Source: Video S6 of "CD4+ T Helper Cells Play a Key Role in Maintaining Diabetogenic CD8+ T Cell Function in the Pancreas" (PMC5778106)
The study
The authors use intravital two-photon microscopy in the surgically exposed pancreas of living, anaesthetised mice to follow two T cell populations during diabetes onset. Host InsHA-mCherry mice express influenza hemagglutinin (HA) in beta cells; they are sublethally irradiated and given HA-specific T cells of both types.

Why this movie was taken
It compares T cells after injection of an antibody that blocks MHC class II, the molecule that presents antigen to CD4+ T cells, or of a control antibody. Left panel: isotype control; right panel: anti-MHC class II. The movie opens with a title card. Green: clone 4-GFP CD8+ T cells; blue: HNT-CFP CD4+ T cells. Beta cells are not shown in a colour here. Day 8 after transfer, 1-2 h after i.v. antibody. Each image is a 190 µm z-projection, 300 × 300 µm; 16 min in total, played at 7 frames/s. No clock or scale bar is mentioned.

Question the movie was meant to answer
Does blocking MHC class II affect how CD4+ and CD8+ T cells move in the pancreas, and if so, how?

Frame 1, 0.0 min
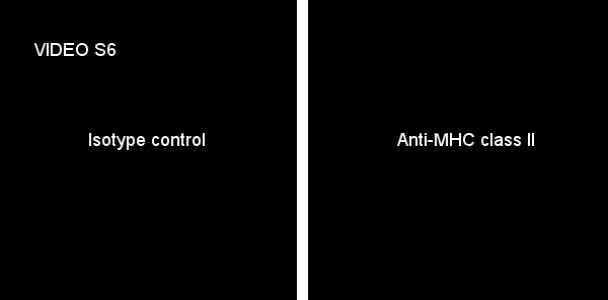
The system is an autoimmune attack on the pancreas, carried out by two T cell populations that recognise the same beta-cell protein, HA, through different presenting molecules. Clone 4 CD8+ T cells read HA peptides on MHC class I, which beta cells themselves can display, so they can engage and kill their target directly. HNT CD4+ T cells need peptide on MHC class II, carried mainly by macrophages, dendritic cells and other antigen-presenting cells that have taken up beta-cell material.

In other tissues, T cells crawl by actin-driven amoeboid motion, and T cell receptor engagement raises calcium and can slow or arrest them; chemokines and the matrix also set their speed and path. The anti-MHC class II antibody therefore asks whether continuing antigen contact shapes movement here at day 8. CD4+ cells should feel the block directly. Any CD8+ change would probably be indirect, through CD4+ help or altered antigen-presenting cells, since their own ligand is untouched. One to two hours is long enough to disrupt contacts, but probably short for large changes in cell recruitment.

This opening frame only names the two conditions, isotype control and anti-MHC class II. No T cells are shown yet, so neither their numbers nor their motility can be judged.

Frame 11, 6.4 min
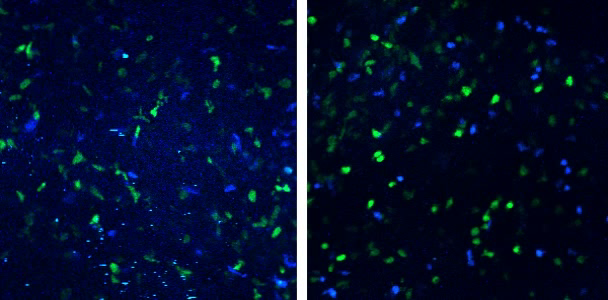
Both T cell populations have infiltrated the pancreas in both conditions, but their shapes differ. In the control, many clone 4 CD8+ and HNT CD4+ cells are stretched or irregular, some with narrow extensions, as expected of polarized, crawling T cells. After anti-MHC class II, most cells of both types are compact and rounded, although a few stay elongated. Both types remain plentiful, so the block has not emptied the tissue.

In other tissues, rounding often goes with weak actin-driven polarity and slow movement. MHC class II contact may therefore be helping to keep these cells motile, rather than simply holding CD4+ cells in place. Rounded CD8+ cells would fit an indirect effect, perhaps through CD4+ signals or antigen-presenting cells. Differences in local tissue or blood supply between the two fields could also explain it.

With only one cell image so far, speed cannot be judged, and adjacent cells in this deep projection need not be touching.

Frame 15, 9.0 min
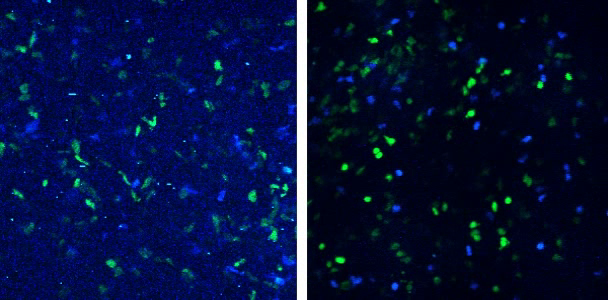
Over about four minutes, movement is mixed in both conditions, and a cell's shape does not predict it. In the control, about half the CD8+ cells stay within 4 µm of their sites, many while changing outline; one bends into a V with little net travel. This fits cells that remain polarized but are held locally, perhaps by antigen contact or matrix. A few control cells do travel, including a CD8+ cell that crawls 15-20 µm.

After anti-MHC class II, a pair of rounded CD8+ cells stays put, as does a rounded CD4+ cell below it. But two compact CD8+ cells crawl about 22 and 27 µm and a compact CD4+ cell about 25 µm, so the block has not shut down the crawling machinery. The CD8+ cell just above the pair moves roughly 15 µm and tapers behind. It begins beside a CD4+ cell and leaves it with a clear gap, so any contact was brief.

This weakens my earlier suggestion that rounding means poor motility and that MHC class II keeps cells moving; loss of class II contacts could instead release some cells. Fast cells are more common after the block, but the two conditions overlap, and the control signal is noisier.

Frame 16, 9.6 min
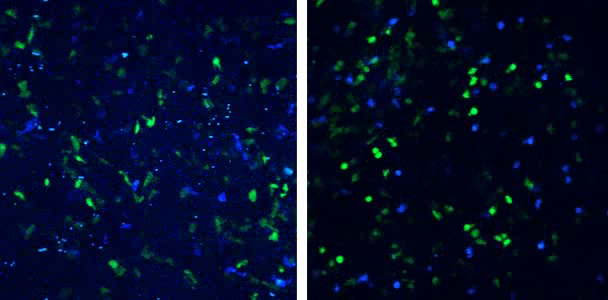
Over about a minute, the two conditions differ more for CD8+ than for CD4+ cells. In the control, almost no CD8+ cell shifts by more than 5 µm: the V-shaped CD8+ cell draws into a compact form almost in place, and a CD4+ cell rounds without leaving its site, so their cytoskeletons are active but produce little travel.

After the block, about a quarter of the CD8+ cells shift by more than 5 µm, while the rounded CD8+ pair stays still, which argues against whole-tissue drift. The CD8+ cell that crawled above that pair now advances only a few micrometres, suggesting stop-and-go migration. For CD4+ cells the typical step is the same in both conditions, about 2.4 µm, with only slightly more long steps after the block.

This step therefore gives little support for direct release of CD4+ cells from class II contacts. If the CD8+ difference comes from the antibody, it is probably indirect, since their own ligand is untouched; local matrix or chemokine differences could also explain it. The brief control specks are noise, not cells.

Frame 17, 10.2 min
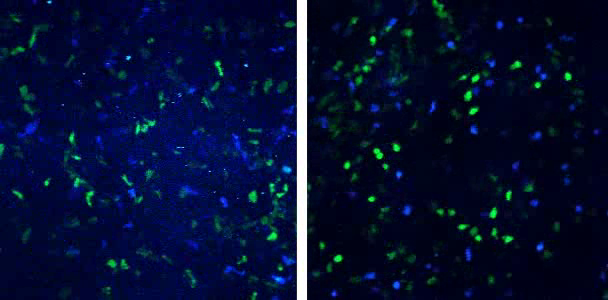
In the control, T cells keep remodelling their shape while staying in local groups. An HNT CD4+ cell remains between two clone 4 CD8+ cells as it becomes more compact and the lower CD8+ cell shortens. Nearby, two bright CD8+ cells now form an almost continuous chain, either because one has spread toward the other or because a third has entered between them. Such clustering would fit cells sharing an unlabelled antigen-presenting cell, but the deep projection cannot prove contact.

After anti-MHC class II, both types continue to move in short steps. Two CD8+ cells that were side by side separate to roughly 14 µm, and several CD4+ cells shift about 6-8 µm, while other cells of each type hold their positions. The CD8+ cell that had crawled and then slowed moves about 6 µm again, supporting stop-and-go migration.

Control cells now step just as far: the typical one-minute shift is about 3 µm for CD8+ cells in both conditions, and for CD4+ cells about 3 µm in the control against 2.4 µm after the block. Release from class II-dependent restraint is not visible in this interval, though it is not excluded.

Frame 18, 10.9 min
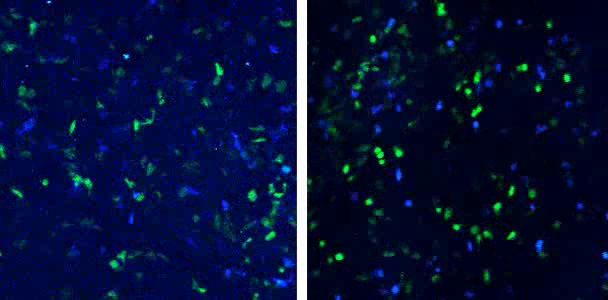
Control T cells move as much as those under the block in this minute: the typical shift is about 3.5-4 µm for both types in both conditions, although image noise may inflate the control value. In the CD8+ chain, one cell stays compact and nearly in place while its neighbour thins into a bent strand about 20 µm long, still reaching it. This favours one cell having spread rather than a third entering, and suggests crawling or squeezing through matrix, or pulling against an attachment. Another CD8+ cell apparently steps about 12-14 µm to join a neighbour beside a CD4+ cell, while the CD4+ cell flanked by two CD8+ cells keeps that company. Shared local contacts are therefore possible, though unproven at this depth.

After anti-MHC class II, several CD8+ cells and a few CD4+ cells shift about 5-8 µm, while one CD8+ pair and a lower CD4+ cell stay put.

Motility in the control thus rises and falls, and this interval weakens the case for release by the block. The steadier difference is shape, stretched in the control and compact after the block, which local tissue could also produce.

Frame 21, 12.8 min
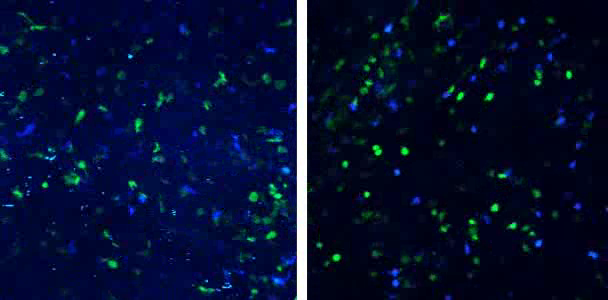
After anti-MHC class II, T cells of both types keep crawling, now over longer distances. In about three minutes one CD4+ cell travels about 27 µm, and one CD8+ cell about 20 µm, fastest at first, leaving a CD4+ cell that moves little. Another CD4+ cell advances about 13 µm and ends beside a CD8+ cell, while another CD8+ cell moves roughly 17 µm and settles next to a CD4+ cell. Blocking class II therefore does not prevent the two types from meeting, perhaps on shared chemokine cues or tracks. The rounded CD8+ pair still holds its site, so tissue drift cannot explain these paths.

In the control, the bent CD8+ strand shortens and loses its bridge, consistent with a cell pulling in an extension. Several CD4+ cells barely move, but one CD4+ cell crawls about 12 µm and one CD8+ cell shifts about 15 µm, mostly late. Line noise worsens here, so fine outlines are unreliable.

The typical shift over this interval is now about 9 µm for CD4+ cells under the block against 4 µm in the control, and 6 against 3 µm for CD8+ cells. This restores support for release from class II-dependent restraint, though a CD8+ change would have to be indirect and movement in both conditions still overlaps.

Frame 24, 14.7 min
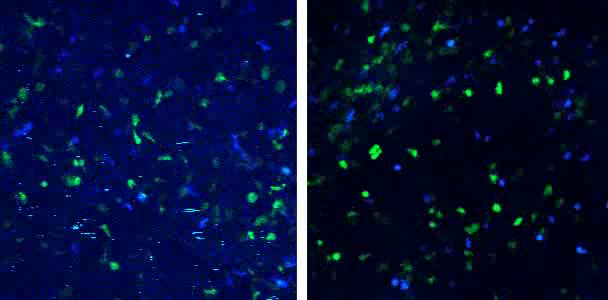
With MHC class II blocked, T cells of both types keep migrating through the tissue on independent paths. One CD4+ cell travels about 19 µm, stretching early and then becoming compact again, as in an amoeboid extend-and-retract cycle. Another CD4+ cell covers roughly 14 µm in a different direction, and a CD8+ cell steadily leaves its local group over about 16 µm. Their differing headings and the stationary CD8+ pair argue against drift.

Not every association loosens: one CD8+ and one CD4+ cell stay side by side for the whole interval, shifting together as the CD4+ cell slides around its neighbour. Shared cues or another attachment could keep them close without a class II contact.

In the control, one CD8+ cell appears to elongate, then resolves into two bodies about 20 µm apart; two overlapping cells moving apart or a division could both explain this. A curved neighbour approaches them by about 10 µm, and one CD4+ cell crawls about 16 µm, but most cells of both types barely move.

Typical shifts over these three minutes are about 8 µm for CD4+ and 6 µm for CD8+ cells under the block, against 3 µm for both in the control. This favours class II-dependent restraint of CD4+ cells. The similar CD8+ contrast must be indirect or reflect different local tissue, which two fields cannot separate.

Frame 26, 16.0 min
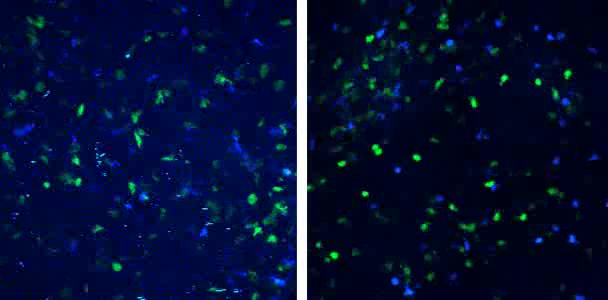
With MHC class II blocked, T cells of both types are still crawling as the movie ends. One clone 4 CD8+ cell leaves the gap between two stationary CD8+ neighbours, stretching as it moves about 14 µm in the last two minutes toward a CD4+ cell that hardly shifts. Two HNT CD4+ cells travel about 13 µm on different headings, while another stays put. The mixed CD8+/CD4+ pair remains together, moving some 7-10 µm, so some partnership or shared path persists without needing fresh class II contact. The rounded CD8+ pair again holds its site.

In the control, the stretched CD8+ cells and most CD4+ cells keep their places, although one CD4+ cell shifts about 9 µm and a few CD8+ cells move slightly. Shifts above 10 µm are rarer here than after the block, for CD4+ cells (about 1 in 12 against 1 in 4) and for CD8+ cells (1 in 40 against 1 in 7).

Overall, the movie fits class II contact restraining CD4+ cells directly. The CD8+ cells differ by as much, so either they are restrained indirectly, perhaps through shared antigen-presenting cells or CD4+-derived signals, or the two fields differ in more than the antibody. Proof needs tracking across several mice.

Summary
HA-specific T cells infiltrate the pancreas and can slow where they meet antigen: CD8+ cells through MHC class I, which beta cells can display, and CD4+ cells through class II on antigen-presenting cells. The movie tests whether class II contact still shapes behaviour at day 8. From 6.4 min both populations are plentiful in both conditions, with more stretched or irregular cells in the control and more compact cells after the block. By 9.0 min some CD4+ and CD8+ cells under the block have crawled 22-27 µm. From 9.6 to 10.9 min the contrast fades, and at 10.9 min typical steps are equal. From 12.8 to 16.0 min it returns: cells of both types under the block make paths of 10-27 µm on different headings, while most control cells keep their places. Arrest persists in both: after the block, a CD8+ pair and several single cells of each type hardly move. The first ten frames are a title card, so the recording really begins at label 6.4 min and successive images are about one minute apart.

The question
The movie answers partly. For CD4+ cells, it favours class II contact promoting arrest: over the whole recording the typical speed is about 2.6 µm/min in the control and 4.1 µm/min after the block, and steps under 2 µm fall from 44% to 27%. Release is incomplete, and control CD4+ cells are not all arrested; one migrates about 50 µm in all. For CD8+ cells the contrast is similar (about 2.4 against 3.5 µm/min; short steps 45% against 28%), so these two fields do not show an effect confined to CD4+ cells. Their own ligand is untouched, so the CD8+ change is either indirect, which is a guess, or a field difference. Location matters: in the same model, T cells inside islets move more slowly than those in exocrine tissue (PMC5990596), and beta cells are not shown here. There is no pre-antibody recording and only one field per condition. Tracking across mice, matched for distance to islets, is needed.

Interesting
1. Shape and travel are uncoupled. Control cells are more elongated (CD8+ length-to-width about 1.7 against 1.35) yet often stay in place, while compact cells under the block travel far. Stretched cells may be tethered or confined by matrix. However, a few stretched CFP-positive bodies in the control, about 18-30 µm long, keep place and outline throughout and may not be T cells; the contrast in speed remains when bodies that never leave their site are excluded. Confidence is low to moderate. Test: image one field before and after antibody, with collagen signal and an actin reporter.

2. Some arrest survives the block. The CD8+ pair and at least two CD4+ cells keep their sites from 6.4 to 16.0 min while neighbours move. CD8+ cells could be held by class I; CD4+ cells by chemokines, adhesion, incomplete blockade or inactivity. In the same model, blocking CXCR3 raises motility of both types in islets, whereas blocking integrin β1 slows both (PMC5990596), so chemokine retention is the better candidate. I am confident of the persistence, not its cause. Test: calcium reporters, class I or CXCR3 blockade, and measurement of antibody coverage.

3. CD4+ and CD8+ cells still come together under the block. One mixed pair stays close while moving (12.8-16.0 min), suggesting shared chemokine cues, a common track or chance. Confidence is low because the projection hides depth. Test: three-dimensional distances against randomized tracks, with antigen-presenting cells labelled and chemokine receptors blocked.

